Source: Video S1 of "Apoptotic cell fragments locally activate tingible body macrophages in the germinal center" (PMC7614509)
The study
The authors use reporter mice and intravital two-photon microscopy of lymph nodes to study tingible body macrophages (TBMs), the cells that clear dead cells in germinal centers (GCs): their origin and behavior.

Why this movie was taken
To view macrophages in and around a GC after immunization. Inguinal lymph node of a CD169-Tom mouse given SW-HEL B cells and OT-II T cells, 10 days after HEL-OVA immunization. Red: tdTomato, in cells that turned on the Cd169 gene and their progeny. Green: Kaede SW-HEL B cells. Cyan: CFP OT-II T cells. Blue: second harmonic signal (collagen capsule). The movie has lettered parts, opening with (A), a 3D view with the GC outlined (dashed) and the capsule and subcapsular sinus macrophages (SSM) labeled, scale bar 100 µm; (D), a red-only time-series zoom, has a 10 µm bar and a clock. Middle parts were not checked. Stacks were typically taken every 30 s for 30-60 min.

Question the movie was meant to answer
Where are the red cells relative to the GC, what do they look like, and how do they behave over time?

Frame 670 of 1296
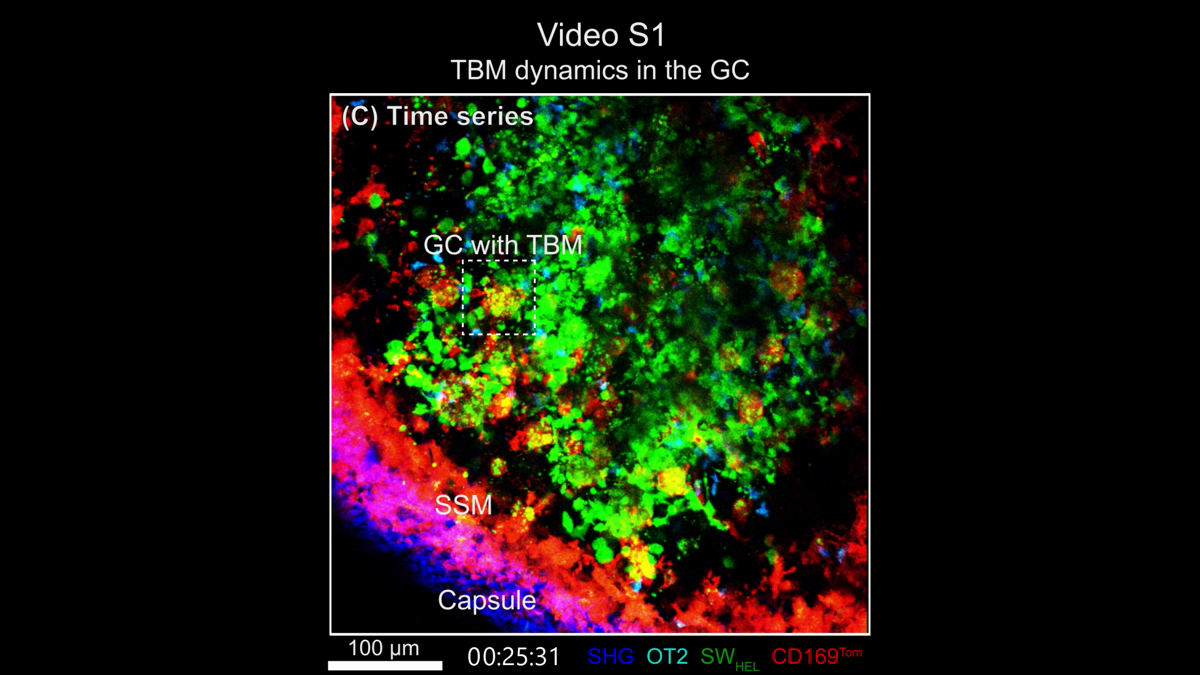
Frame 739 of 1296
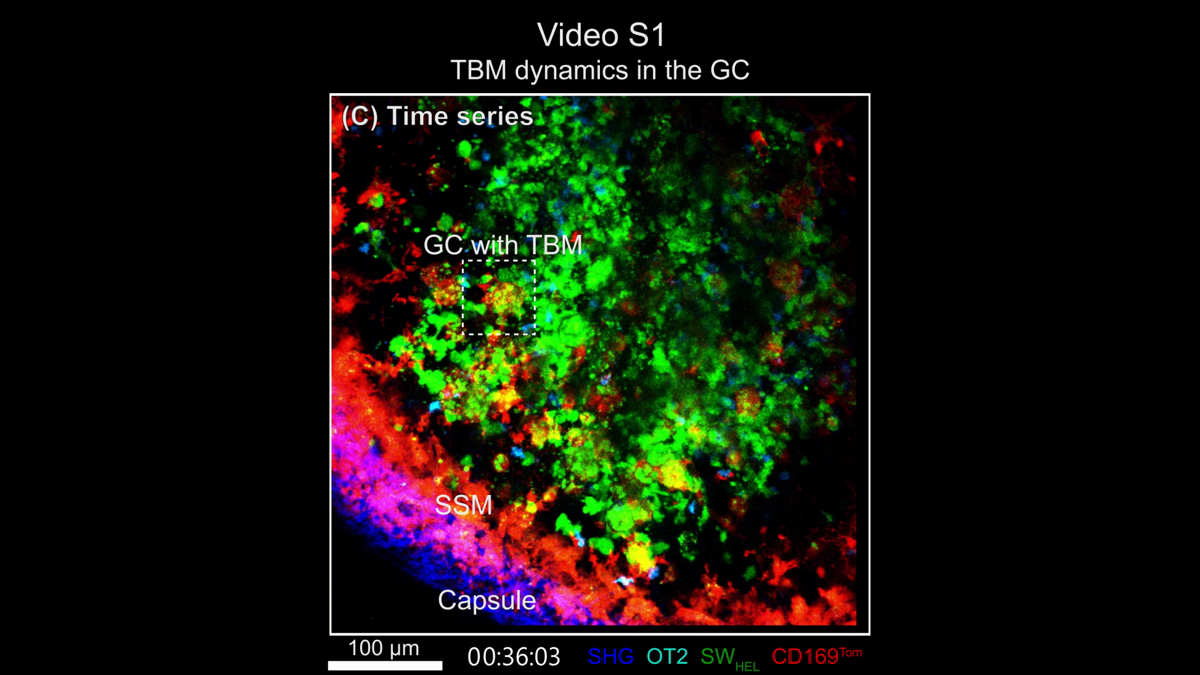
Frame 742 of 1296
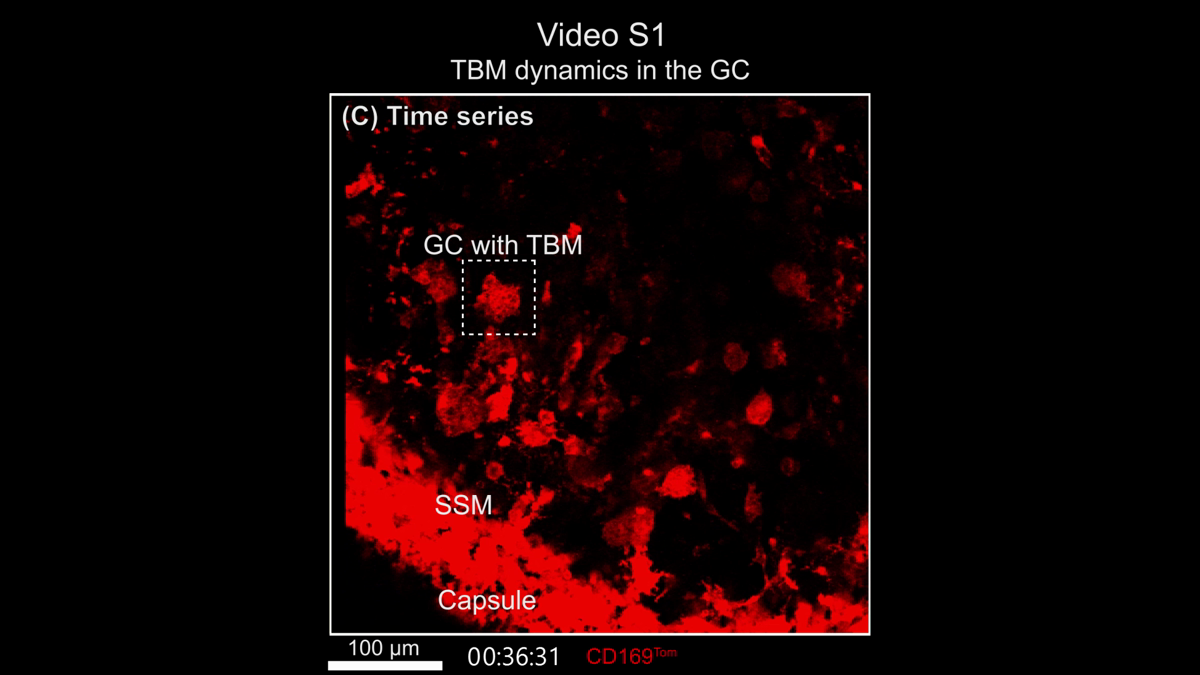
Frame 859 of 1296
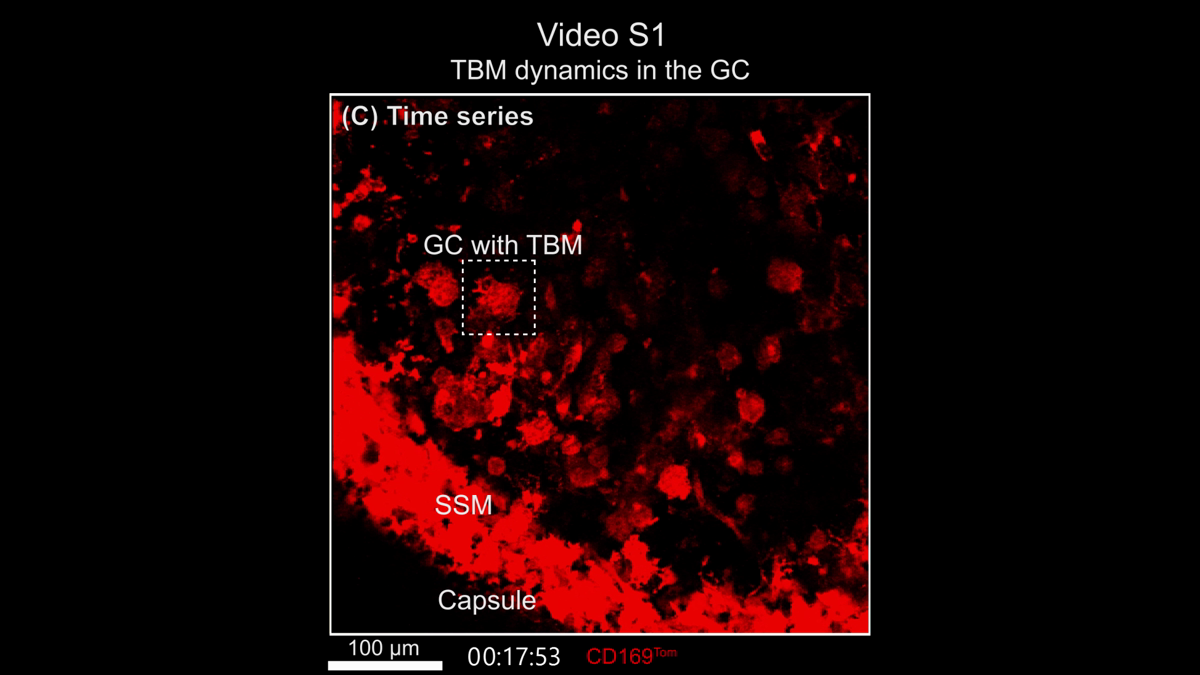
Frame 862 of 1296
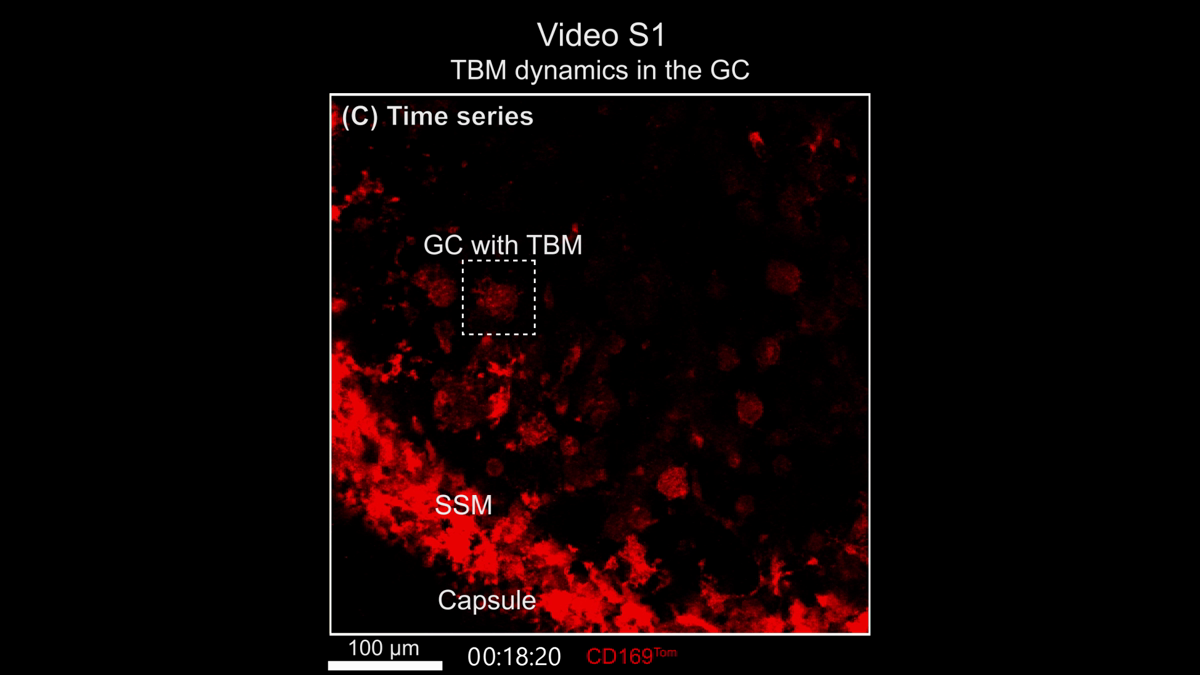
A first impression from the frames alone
A stationary TBM appears to catch a small free Kaede-labeled body with a thin process and hold it at a distance on a stalk. A Kaede-labeled body smaller than most nearby B cells lies almost bare of tdTomato until about 25.5 min. A tdTomato process largely wraps it by 27–28 min. The body turns patchy by 33 min and is still outside the TBM outline on a stalk at 36 min, while the TBM body stays within a few micrometers of its place. A macrophage that reaches out could clear more territory than its own margin covers. Holding cargo outside the body for minutes is unlike quick internalization and might reflect fragmentation at the tip, slow retrieval or failed uptake. That the target is a dying B cell or fragment is inference, since no death marker is present.

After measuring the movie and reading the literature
Macrophage arm wraps a small B-cell-derived body
In one event, a germinal-center macrophage that stays in place wraps a thin arm around a small green-labeled body just outside its edge, and the body is still outside when the film ends about 9 minutes later, which is the kind of capture the source paper already shows.

Tingible body macrophages clear dead B cells in germinal centers. The first reader saw one such cell, without moving, catch a small green body on a thin process and hold it on a stalk. I asked whether this is real and whether it is new. Everything below is one event in one cell.

What cannot be tested here comes first: whether process and body lie at the same depth, whether the target is dying, whether the cup sealed, and what happens after 36 min. The claim of a fresh catch at 25.5 min is not secure: a red link across the same gap was already measurable at 18-22.6 min, and a green body, probably the same one, sat at the macrophage's edge earlier. Low red gain for most of frames 574-655 limits judgment of those minutes.

The wrapping itself is well supported. At 23.5-25.5 min, at full gain, the body, about 6-7 um wide, is nearly free of tdTomato in 3 of 3 distinct volumes: 0.09-0.14 of the macrophage's brightness, red in 0-2 of 12 sectors. Red then rises to about 0.5, with at least 10 of 12 sectors covered in 5 of 6 volumes and all 12 in 2 of 6. The zoom shows a hollow ring with a neck to the macrophage at about 27-29.5 min. Other small green bodies have a median of 0.03-0.08 and show no step; whole-field red is steady over the rise. Against this, the averaged red profile in panel C peaks at the center rather than the rim, and 16-30% of control bodies exceed 0.35.

Coverage falls to 7-9 of 12 at about 30-32 min, then recovers: partial reopening or a shift of view. The 'patchy' change is small and beside a view jump. The late stalk touches another bright red body. The body is still outside about 9 min after wrapping, when the film ends.

The biology is in the source paper. Stationary TBMs use processes to chase and capture fragments and survey a 6.12-fold larger volume. Fig 2J shows capture at 25:51, internalization still on the process at 30:17, and the fragment near the body only at 38:37. Fig 6D shows one GC macrophage with three rings on stalks. Zebrafish microglia also form cups at branch tips, and about 40% of cups are aborted.

Best reading: a routine phagocytic cup on a process, about 0.7. A separate 'holding' or failed-uptake behavior is not shown, and its cause is untested. None of the five other movies was usable for repetition. Low interest.

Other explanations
(1) Depth overlap: a process passes above or below a free body. Likelihood about 0.12. For: 3 um z-steps, possible projection, view jumps, center-peaked red in panel C. Against: high coverage follows the same body over 6 volumes and again over 5, with a cargo-sized ring in the zoom.
(2) The body was already attached or partly engulfed, or was shed by the TBM, rather than newly caught. Likelihood about 0.15. For: green body at the margin before 23 min; bridge 0.56 at 18:02 and 0.40-0.45 at 18:57-22:37. Against: at 23.5-25.5 min, at full gain, it is nearly free of red in 3 of 3 volumes.
(3) Failed or aborted uptake: an outcome compatible with the best reading. For: coverage drop at 30-32 min. Against: it returns to 10-12/12 in 5 of 5 volumes. Undecidable, since the film ends.
(4) Fragmentation at the tip: weak; small CV change beside a view jump.
(5) Display gain: rejected for the main rise; whole-field red is about 50-55 from frame 658 to 715.
(6) The late stalk belongs to, or merges with, the bright red body below: quite possible for its far end.

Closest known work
Nearest: PMC7614509 (source, opened). Same cell type, reporter and process capture; its 1 pictured event (Fig 2J) takes about 13 min from capture to the body. Differs: day 14 GC, another cell, retrieval is seen. Left as new: only one further, unfinished example with measured coverage.
PMC9674339 (opened): zebrafish microglia form phagosomes at the tip of a long extension or at the soma; closed cups are transported to the soma, and about 40% of cups are aborted. Differs in organism, tissue and use of a dead-cell sensor.
PMC10820749 (abstract only): Muller glia form phagocytic cups and often pass the dying cell to microglia; less close.
A 2023 paper on TBMs taking up B cells by dendrites is recalled from memory; two searches did not return it, so it is a lead only.

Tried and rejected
A first automatic track drifted into the TBM body (cargo columns) and was discarded; a check is a constrained re-track whose positions match the montage. TBM edge detection in the zoom failed when neighbors merged (areas jumping at 1240, 1246, 1282, 1291), so no gap distance in um is given. Panel C radial profiles did not show a hollow rim. Gain, duplicate frames and view jumps were checked. Sampled frames of S3 and S5 show no capture time series. No extra test was run at the final check: few calls were left, and the deciding tests need raw z-planes or a death marker.

